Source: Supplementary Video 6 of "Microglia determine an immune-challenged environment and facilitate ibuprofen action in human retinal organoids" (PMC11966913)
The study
The authors dissociate retinal organoids made from human induced pluripotent stem cells, plate them as 2D cultures with or without stem-cell-derived microglia, and test what microglia, a viral mimic and ibuprofen do there.

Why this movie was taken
It is part of the basic description of spontaneous calcium activity in these cultures. Cells received an AAV carrying the calcium sensor GCaMP6s (shown in grey, brighter when calcium rises) under a ubiquitous promoter at week 17 and were imaged at about week 20, at 37 °C and 12.16 Hz. The protocol is a 2.5 min baseline, addition of a mixture blocking glutamatergic synaptic transmission (NBQX, CPP and APB/DL-AP4), 5 min incubation, then 2.5 min more. Single panel. The printed counter has no unit and may be a frame number. It is not stated whether this culture contains microglia, or at which frame, if any, the movie passes from baseline to blockers. Scale bar 10 µm.

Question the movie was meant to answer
How do the cells' spontaneous calcium transients compare before and after glutamatergic transmission is blocked?

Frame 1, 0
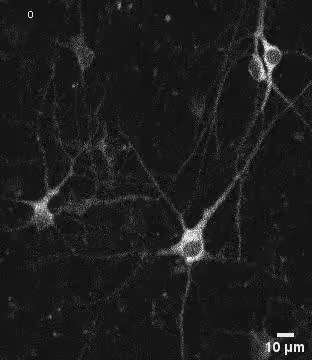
These are human retinal neurons, replated from organoids and regrown into a sparse two-dimensional network. A large multipolar cell sends several long processes across the field, a second branched neuron lies to its left, and two smaller cell bodies press against each other along a shared bundle of neurites. The shapes suggest ganglion or amacrine-like cells, but the ubiquitous promoter labels without regard to type, so identity is a guess.

In such neurons, depolarisation opens voltage-gated calcium channels, and calcium entering the cytosol brightens GCaMP6s; pumps and exchangers then clear it over a second or more. The drive could come from glutamate released by neighbours, or from intrinsic pacemaking, gap junctions or other transmitters. The blockers separate these: NBQX stops AMPA/kainate receptors, CPP stops NMDA receptors, and AP4 activates group III metabotropic receptors, including the mGluR6 of ON bipolar cells. Transients that survive would point to non-glutamatergic drive.

For now the neurons look intact, with continuous neurites and dark nuclei ringed by brighter cytoplasm, as expected for a sensor kept out of the nucleus in healthy cells. The multipolar cell and the pair are brightest, but one frame cannot separate higher calcium from more sensor, so this is only a reference point.

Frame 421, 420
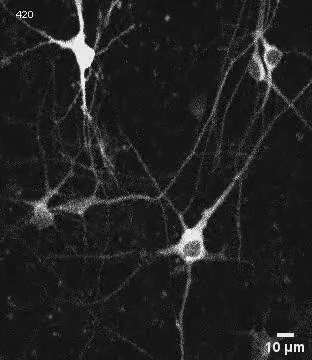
A neuron that had been almost silent has now entered a large calcium transient. The upper-left cell stays dim until about 408, but by 420 its soma saturates and its processes are lit far from the cell body, an onset of about a second if the counter is frames. Such whole-cell entry probably reflects a burst of action potentials opening voltage-gated calcium channels. Its earlier dimness therefore meant low resting calcium, not lack of GCaMP6s.

A spindle-shaped neuron beside the left branched cell brightens in the same second, along with a long branching process that runs toward the bundle at the cell pair. Shared input or a connection could explain this, but so could chance.

The multipolar neuron has meanwhile been firing its own series of transients. Its thin processes, including the curved neurite toward the lower left, fill together near 18, 108, 168, 234, 288 and 372, one every four to eight seconds on the frame reading, while the soma stays near saturation and shows only ripples. A repeating burst of that kind could come from an intrinsic oscillator or from rhythmic input. The left neuron follows slower, smaller rises near 78 and 306 with a low near 240. So the network is not firing as one. At about 35 s this should still be baseline, so blocker effects cannot be judged.

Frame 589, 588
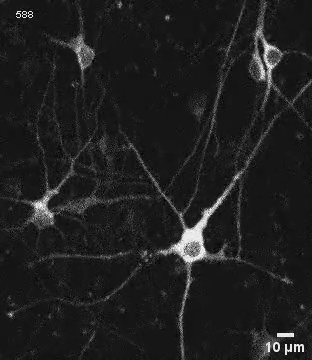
The upper-left neuron is now clearing its calcium load. Its soma stays saturated to about 500, the nucleus reappears as a darker disc soon after, and by 588 the cell is dim again, so the transient was reversible rather than the lasting overload of a dying cell. Its branches fade before the soma, partly because a saturated soma hides its own early decline, and probably also because thin neurites have more membrane, and so more pumps and exchangers, per unit volume. If the counter is frames, this recovery takes over ten seconds, longer than GCaMP6s kinetics alone would explain, suggesting prolonged firing or a large load that clears slowly.

The spindle-shaped neuron and its long process decline over the same interval, keeping shared input possible but unproven. The multipolar neuron keeps up its repeated bursts through all of this: its thin lateral, ascending and curved processes fill near 468, 528 and again by 588, empty in between, and ignore the upper-left cell's event. The left neuron fluctuates only slightly. Activity therefore remains largely cell by cell. On the frame reading, 588 is about 48 s, so this decline should still be baseline, not an effect of the blockers.

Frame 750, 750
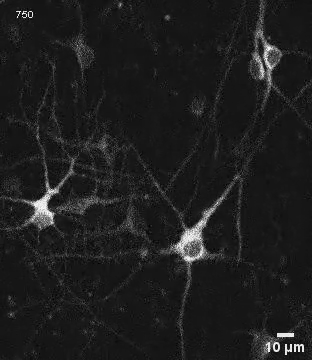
The multipolar neuron is clearing calcium in steps, with fresh entry interrupting the decline. Its thin processes dim by about 666, brighten together with the soma at 696, then fade again by 750, when its lateral and upper branches are nearly lost while the soma stays bright. Soma and branches rising together suggests a new burst of spikes spreading through the cell, and the thin branches emptying first fits the surface-to-volume explanation given earlier.

As this cell falls, the left branched neuron enters a stronger transient, its soma and proximal processes brightest at 750. A triangular neuron between the two, barely detectable until about 720, also fills with signal, along with fine neurites nearby. Near-coincident onset could mean shared input or coupling, but one episode cannot show it. The upper-left neuron continues to sink toward rest, and the paired cells change little.

If the counter is frames, 750 is about 62 s, still baseline, so this turnover would be spontaneous rather than blocker-driven.

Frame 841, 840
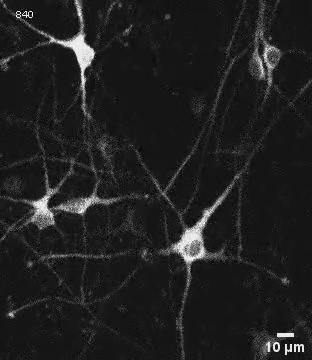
The upper-left neuron has fired again, and the spindle-shaped neuron has risen with it. Both are near rest at 828; by 840 the upper-left soma is saturated and its main processes are lit, an onset of about a second if the counter is frames. That speed fits a spike burst opening voltage-gated channels, and the cell's recovery and second response argue against damage.

The long process toward the paired cells brightens too, repeating the grouping seen at 420. Chance is now less likely, and shared input or coupling more so. The upper-left neuron's descending branch reaches neurites above the spindle cell, a possible contact, but onset order is unresolved and no synapse is shown.

The left neuron meanwhile clears calcium after about 762, its upper branches fading, and the triangular neuron dims. The multipolar neuron fills its thin processes at 780 and again at 840. Those two bursts are five seconds apart on the frame reading, close to the spacing of its earlier ones, so the second probably belongs to its own series and its coincidence with the upper-left cell need not mean it joined that event. On the frame reading, 840 is about 69 s, still baseline.

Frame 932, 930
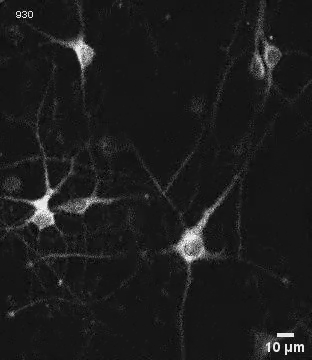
The upper-left neuron is now removing the calcium from its second transient, and its partners recover with it. Its soma stays saturated to about 888, then the nucleus reappears from 900 onward, while its distal branches have already emptied, the same order as after the first event. The spindle-shaped neuron and the long process toward the paired cells fade over the same interval. This group has therefore shared both rise and decline twice, strengthening the case for common drive or coupling.

The left neuron goes the other way, its soma and upper branches brightening by 900 to 918 as the others fall. It touches or closely overlaps the spindle cell, so physical closeness alone does not synchronise them. It also recovered during the first decline; inhibition followed by release could explain this, but so could its own rhythm.

The multipolar cell's soma brightens modestly near 900, then its thin branches fade. On the frame reading, 930 is about 76 s, still baseline.

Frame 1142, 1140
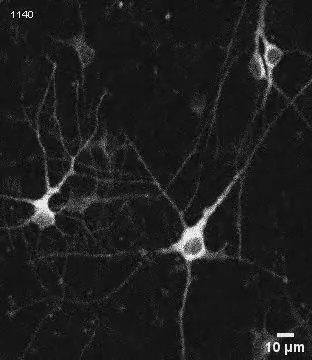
The upper-left neuron finishes clearing its second load and sinks nearly to rest by 1038. The multipolar neuron's repeated bursts can be followed near 954 and weakly near 1008, then vanish in a general fading that also takes the paired cells and many neurites down to about 1104.

Focus drift is the likeliest cause of that fading. A rounded cell beside the left neuron brightens as the others dim, and all reverse together between about 1110 and 1146, when nuclei turn sharply dark and the multipolar cell, the pair and many fine neurites are bright at once. So neither the fading nor the common brightening at 1140 can be read as calcium, and no network burst is shown. The left neuron's soma, bright throughout the drift, dims as the plane returns, so its apparently sustained load was partly optical. Its upper branches do fill near 1104 to 1134, which fits another burst in this cell but is hard to separate from refocusing.

The return is graded over about three seconds on the frame reading, as a focus correction would be, whereas a join to a new recording would change everything at once. At about 94 s this should still be baseline.

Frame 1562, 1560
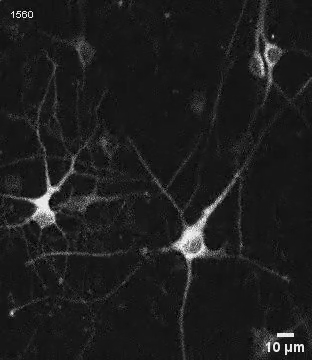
The multipolar neuron now shows a regular rhythm. Its ascending, lateral, descending and curved processes fill together near 1152, 1206, 1272, 1332, 1392, 1452, 1512 and close to 1572, about every five seconds if the counter is frames, and partly empty between. Such even spacing suggests an oscillator, either in the cell's own membrane or in a rhythmic input, and the curved neurite's rise at every beat makes it very likely a branch of this cell. The soma, near saturation, hides most of the cycle.

The left neuron runs at its own pace: its arbor refills near 1266, 1344, 1422 and 1548 after a low around 1206, six to ten seconds apart and not locked to the multipolar beat. The triangular neuron fills between about 1330 and 1420 and fades by 1488, overlapping the left neuron's rises as it did near 750, but it stays faint at 1560, so any link between them is loose.

The upper-left neuron shows no large transient and the spindle cell stays level. Two earlier events cannot establish a rhythm, and at under 130 s this should still be baseline, so their silence is not evidence of lost glutamatergic drive.

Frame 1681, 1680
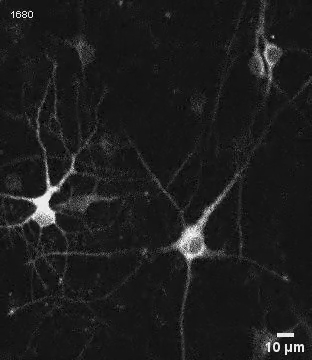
The multipolar neuron's rhythm is interrupted by one long pause. After its beat near 1572 its thin processes empty until about 1644 and refill only by 1662 to 1668, roughly eight seconds between peaks on the frame reading instead of five. The soma dims over the same pause and partly recovers, so calcium falls throughout the cell when a burst is missed, although the thin neurites show it best. The curved neurite fades and returns in step, as a branch of this cell would.

The left neuron stays loaded, with further bursts near 1590 and from about 1620 to 1656 filling its upper arbor. One of them starts before the multipolar cell recovers; one such sequence does not show that it drives it. The upper-left and spindle-shaped neurons remain quiet.

One late beat could reflect inhibition or simple irregularity of the oscillator. At about 138 s on the frame reading the cells should still be in baseline, so it cannot be put down to the blockers.

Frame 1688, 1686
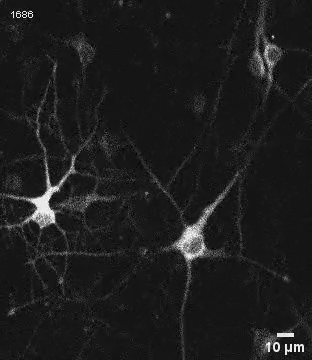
The multipolar neuron is just past the peak of its latest burst and only beginning to clear the calcium. Its lateral and ascending processes are slightly fainter than at 1680, a loss of a few per cent, while the soma and the curved neurite hold. On the frame reading half a second has passed, and its earlier bursts took a few seconds to empty from the thin branches, so little change is expected.

The left neuron stays loaded out into its fine upper and lower branches, and the upper-left and spindle-shaped neurons remain quiet. The paired cells are both still clear. Nothing here indicates a blocker effect.

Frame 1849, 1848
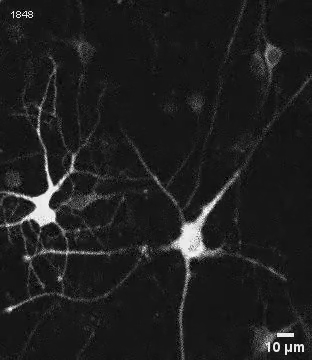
The film almost certainly passes here from baseline to the blocker recording, between 1686 and 1692. In that single step the whole field jumps by nearly a micrometre, the multipolar soma and branches are suddenly fully loaded, the left neuron's upper arbor loses signal, one of the paired cells fades from view and a small rounded cell appears already bright. No calcium signal would do all that at once, so the multipolar brightening at 1692 is not an observed transient: the cell was already loaded when the second recording began. The plane has changed too, so brightness should not be compared across the step.

Within the new recording the neurons are clearly active. The multipolar neuron's thin processes fill by 1740 and again by 1800, five seconds apart on the frame reading, resuming its baseline rhythm. The left neuron fires two whole-arbor transients, starting near 1734 and 1836, the second still at its peak at 1848. Both cells can therefore burst when AMPA/kainate and NMDA receptors should be blocked, probably through intrinsic or other non-glutamatergic drive.

The small rounded cell only loses signal, falling over several seconds, as after a transient that began before the recording. The upper-left and spindle-shaped neurons stay quiet.

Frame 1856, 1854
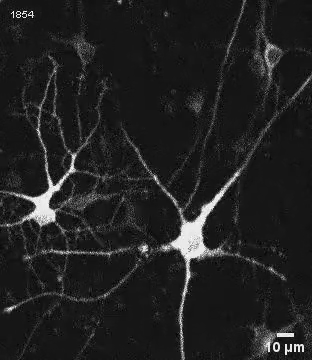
The multipolar neuron fires the next burst of its rhythm. Its ascending process, upper-left branch, lateral process and curved neurite all brighten between 1848 and about 1860, sixty counts after the burst near 1800 and so on time. On the frame reading the rise takes about a second, as a spike burst opening voltage-gated channels would, since GCaMP6s rises faster than it falls.

The triangular neuron begins its own transient in the same half second, just after the left neuron's peak at 1848. The left neuron's soma stays loaded while its arbor begins to empty. The upper-left and spindle-shaped neurons remain quiet.

A small focus change contributes, because fine neurites near the paired cells become clearer while a rounded cell at the far left and the left neuron's lower branches fade. It is far smaller than the step at 1686 to 1692 and brings no shift of the field, so it is not the join to the blocker recording, which should already have begun.

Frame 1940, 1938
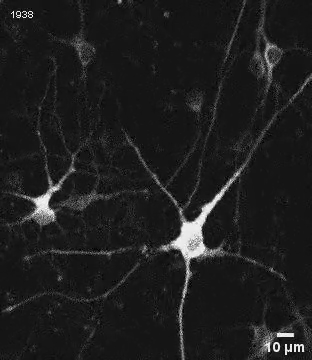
The left branched neuron is clearing the calcium load it had taken up by 1848. Its arbor dims progressively, fine branches nearly vanish by 1938, and the lower soma falls out of saturation from about 1896. This takes roughly seven seconds on the frame reading, resembling its earlier declines, so blockade is not needed to explain it.

The triangular neuron reaches its peak at about 1872, then fades almost completely, a whole transient within about six seconds. It has now risen near a left-neuron peak three times, which favours a loose link, though common input would look the same.

The multipolar neuron keeps its beat: its thin processes empty until about 1908 and refill by 1920, sixty counts after the last burst, while its soma stays saturated. The upper-left and spindle-shaped neurons show no large transient.

If these cells are in the blocker mixture, as the abrupt step at 1686 to 1692 implies, the rises in the left, triangular and multipolar neurons do not need fast glutamatergic transmission.

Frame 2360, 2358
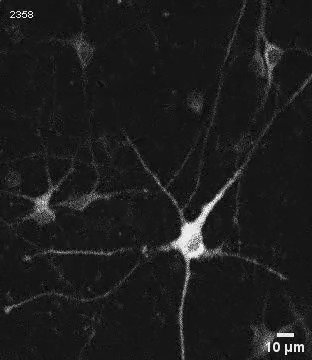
The multipolar neuron's rhythm continues and quickens with the blockers presumably present. Its thin processes fill and partly empty nine times, near 1974, 2022, 2088, 2136, 2178, 2226, 2262, 2310 and 2352, about every four seconds on the frame reading against five to six in baseline. The soma remains near saturation and hides the cycle. A rhythm that survives in this form does not need fast glutamatergic drive; an intrinsic oscillator fits, and retinal starburst amacrine cells do burst rhythmically when isolated pharmacologically early in development (PMC6372601), though nothing identifies this cell. Blockade could have removed a brake, but ordinary drift in rate would look the same.

The left branched neuron fires one strong whole-cell transient, starting near 2058 and peaking by 2076, when even its finest branches are lit. The fine branches have largely emptied by 2148, while the soma declines to 2358, about 23 seconds in all. The adjacent spindle-shaped neuron holds steady, so focus or bleaching alone cannot explain the fall, and no further burst interrupts it.

At its peak, one fine branch reaches toward the multipolar neuron's upper-left process, yet the multipolar beat shows no clear response. The triangular neuron does not join, weakening the link suggested. The upper-left neuron stays silent, as it already was in baseline.

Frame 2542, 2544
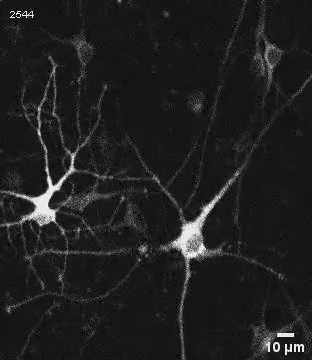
The left branched neuron has broken its quiet spell with two whole-cell calcium transients. Its soma and arbor fill between 2358 and 2388, empty gradually to 2520, then refill more strongly by 2544, when even the fine lower branches are lit. Rises within about two seconds and an arbor decay of about four, if the counter is frames, fit spike bursts followed by slower calcium extrusion, slower still in the soma.

The triangular neuron stays silent during the first burst but fires at 2490 to 2502, about three seconds before the second, and is fading by 2544. It therefore does not simply follow the left neuron; it could help trigger some bursts, or the overlap could be chance.

The multipolar neuron goes on beating near 2394, 2442 and 2502, four to five seconds apart, and its processes are between beats as the left neuron peaks. A left-neuron branch reaches its upper-left process, but the beat keeps its own time, so any contact shows no obvious effect. The upper-left and spindle-shaped neurons remain quiet. With the blockers presumably present, neither the left neuron's bursts nor the multipolar rhythm needs fast glutamatergic input.

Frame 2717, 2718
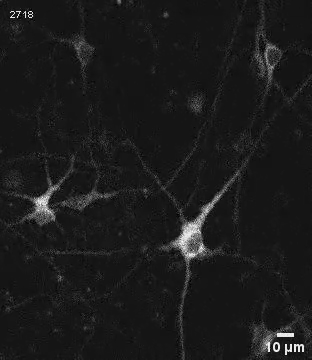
The left branched neuron is pumping out the calcium from its last burst, with no sign of renewed entry. Its finest branches have mostly emptied by 2598 to 2628, while the soma declines steadily to 2718, about 14 seconds in all on the frame reading. This repeats the branch-first order of its earlier recoveries. The triangular neuron is lost by about 2598.

The multipolar neuron's rhythm is slowing. Its thin processes fill near 2556, 2598 and 2664, the last gap lengthening to more than five seconds, and by 2718 they have emptied further than after any recent beat, with the soma dimming too. The curved neurite fades with its lateral process. Calcium extrusion is starting to outrun entry because bursts come less often, though whether the oscillator itself is weakening or is being inhibited cannot be told.

The spindle-shaped neuron and the remaining paired cell hold fairly steady, so bleaching or focus alone cannot explain these declines. The upper-left neuron stays quiet. The blockers have presumably been present throughout this recording, so the slowing is not an immediate response to them.

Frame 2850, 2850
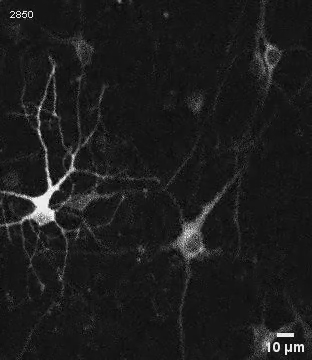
The multipolar neuron fires what looks like a failing beat and then falls silent. Its lateral processes and the curved neurite fill together at about 2748, more than seven seconds after the previous burst on the frame reading, then empty; no further burst has come by 2850, about eight seconds later, and the soma has come out of saturation and is dimming smoothly. Without new entry, pumps and exchangers are returning the whole cell toward rest.

The left branched neuron, after a long recovery, fires another whole-cell transient. Its soma and branches empty to 2826, then from about 2832 to 2850 the soma saturates and even the finest upper and lower branches light up, within about two seconds, as expected for a spike burst. The triangular neuron does not visibly rise beforehand, weakening the idea that it might trigger these bursts.

The multipolar soma is already declining by 2790 and does not drop faster when the left neuron fires, so inhibition through their possible contact is not supported. The upper-left and spindle-shaped neurons stay level. With the blockers presumably present, the left neuron still bursts without fast glutamatergic input.

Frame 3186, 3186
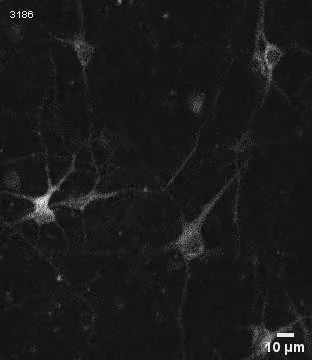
The left branched neuron fires twice more, near 2904 to 2916 and near 3018 to 3024, before it clears its load. Each time its arbor and finest branches refill within about a second on the frame reading, to about the height of the 2850 burst in the first case and somewhat less in the second, while the soma is already near saturation. After the last burst everything empties to 3186, when only the soma and stout proximal processes remain clear, about 13 seconds, close to its earlier recoveries. Three bursts spaced five and nine seconds apart are its densest firing so far in this recording.

The multipolar neuron stays silent throughout. Its soma falls smoothly with a time constant of about seven seconds and levels off near a third of its former brightness, and none of its processes shows a beat. The left and spindle-shaped neurons and the remaining paired cell keep their signal, so this is a change in one cell rather than bleaching or focus. Its oscillator has stopped, or its drive has; lasting hyperpolarisation or run-down would look alike.

The long process toward the paired cells looks continuous with the spindle-shaped neuron, which would explain their shared timing as one cell. The upper-left neuron's descending branch also appears to reach it, a plausible route for their early joint events, but no synapse is shown. Neither fires a large transient here.

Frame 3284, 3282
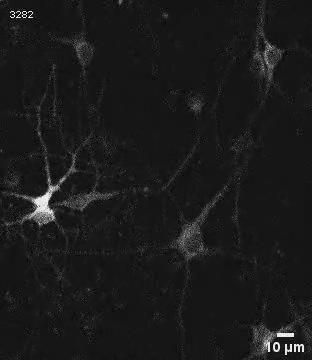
The left branched neuron has fired again, and its calcium is already being cleared. After staying low to 3216, it brightens through its soma by 3234 and lights up its finest upper and lower branches. If the counter is frames, that is within about a second and a half, again fitting a spike burst, though a smaller one than those at 2850 and 2916. The thin twigs then fade through 3282, while the soma and stout processes remain loaded.

Its bursts since 2058 are spaced roughly 5 to 25 seconds apart on the frame reading. This irregular spacing does not suggest a strict pacemaker, although intrinsic bursting or variable input could both produce it.

The burst remains confined to this neuron. The adjoining spindle-shaped neuron shows no matching rise, the multipolar neuron remains silent and dim, and the triangular neuron stays undetectable, further weakening its proposed role as a trigger. The upper-left neuron also stays quiet. With the blockers presumably present, this cell still bursts without fast glutamatergic input.

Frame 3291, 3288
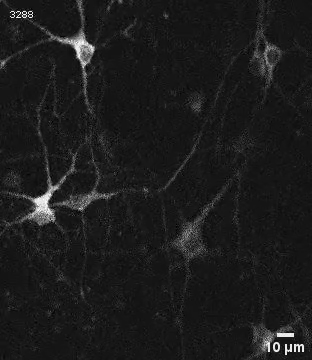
The upper-left neuron has fired its first large calcium transient since 840, and the spindle-shaped neuron rises with it. The upper-left soma and main branches fill between 3282 and 3288, within half a second if the counter is frames, probably as a spike burst opens voltage-gated channels. By 3288 the long process toward the paired cells and two thin descending neurites are lit too, and the spindle soma has begun to brighten. The left neuron's smooth continued decline argues against a cut.

This third joint rise makes chance unlikely. The upper-left neuron's descending branch runs almost unbroken into the spindle cell's upper process, so electrical coupling, synaptic contact or overlapping branches of one cell could all explain it.

The cell had been silent since well before the step to the second recording, and now fires with the blockers presumably present. Its silence was therefore not simply lost glutamatergic drive, and the pair can still fire together without that drive.

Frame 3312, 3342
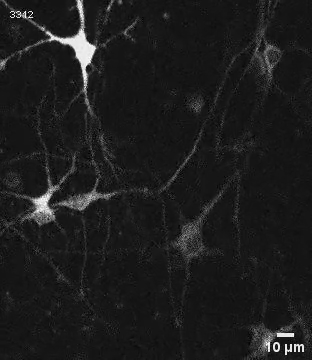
The upper-left neuron reaches the peak of its burst and holds it. By 3294 its soma saturates, hiding the nucleus, and fine side branches light up along its descending process; both are unchanged at 3312, the printed count here. If the counter is frames, the rise took about a second and the soma has been saturated for about a second and a half. Prolonged firing or slow clearance could both explain this, since saturation hides small changes, and the film ends before recovery can be seen.

The spindle-shaped neuron's soma peaks at 3294, within half a second of its processes, and is already falling by 3312 along with its fine descending neurites, while the upper-left cell stays full. So it rises with its partner but clears a smaller load sooner. Overlapping neurites alone would not raise calcium in a separate soma, so electrical coupling, a synapse or shared input is more likely, although none is shown.

The left neuron, touching the spindle cell, keeps losing calcium, and the multipolar neuron stays silent, so the event remains selective. The blockers should be present, so this joint firing does not need fast glutamatergic transmission.

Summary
These replated retinal neurons generate their own calcium transients, mostly cell by cell, and go on doing so after the film passes to the blocker recording. GCaMP6s probably reports spike bursts that open voltage-gated calcium channels, followed by slower extrusion: in the study's companion films, transients almost disappear with TTX or EGTA. On the frame reading, large rises take about one to two seconds, thin branches empty in about four, and somata take ten or more.

Each cell has its own pattern. The multipolar neuron beats rhythmically, every five to six seconds in baseline and every four or so in the second recording, slows after 2600, fires a last burst near 2748 and then falls silent while its calcium drains. The left branched neuron shows frequent small rises in baseline and isolated whole-arbor bursts later, starting near 1734, 1836, 2058, 2364, 2532, 2838, 2904, 3018 and 3228. The upper-left neuron fires with the spindle-shaped neuron at 420, 840 and 3288. No event recruits every cell; the common brightening at 1140 was refocusing.

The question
The printed count follows the file frames and ends at 3317. The blocker recording almost certainly begins between 1686 and 1692: the field jumps by nearly a micrometre and many unrelated cells change in one step. The companion TTX and EGTA films contain the same kind of jump, and the two untreated ones none. Read this way, large transients survive blockade of fast glutamatergic transmission in the multipolar, left, triangular, upper-left and spindle-shaped neurons, so that transmission is not required for them. The strongest local fluctuations fall by only about a fifth across the join, against about four-fifths with TTX, and stay within about 5% between halves of the untreated films.

Some patterns differ: the multipolar rhythm is faster, then stops, and the left neuron's bursts become larger and sparser. The focal plane also changed at the join, and this is one field without a vehicle control, so none of these can be assigned to the blockers. AP4 also activates group III metabotropic receptors, so the mixture does more than block.

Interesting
First, the multipolar rhythm persists under blockade for about a thousand counts and then stops in that cell alone. I am confident of the rhythm and of the stop, because its neighbours keep their signal. Intrinsic oscillation is likely but unproven; isolated immature starburst cells can burst this way (PMC6372601). Patch recording with GABA, glycine, acetylcholine and gap-junction blockers added, plus washout and a vehicle control, would test it and show whether the stop is run-down.

Second, the upper-left and spindle-shaped neurons fire together three times, starting within half a second of each other, while the left neuron touching the spindle cell does not. As the third event comes under blockade, gap-junction coupling, a non-glutamatergic synapse or shared input could explain it. I am fairly confident of the association, not the mechanism. Paired recording and dye filling would test it.

Third, the left neuron bursts irregularly and alone, 5 to 25 seconds apart in the second recording. Intrinsic bursting or variable non-glutamatergic input would both fit; confidence in either is low.

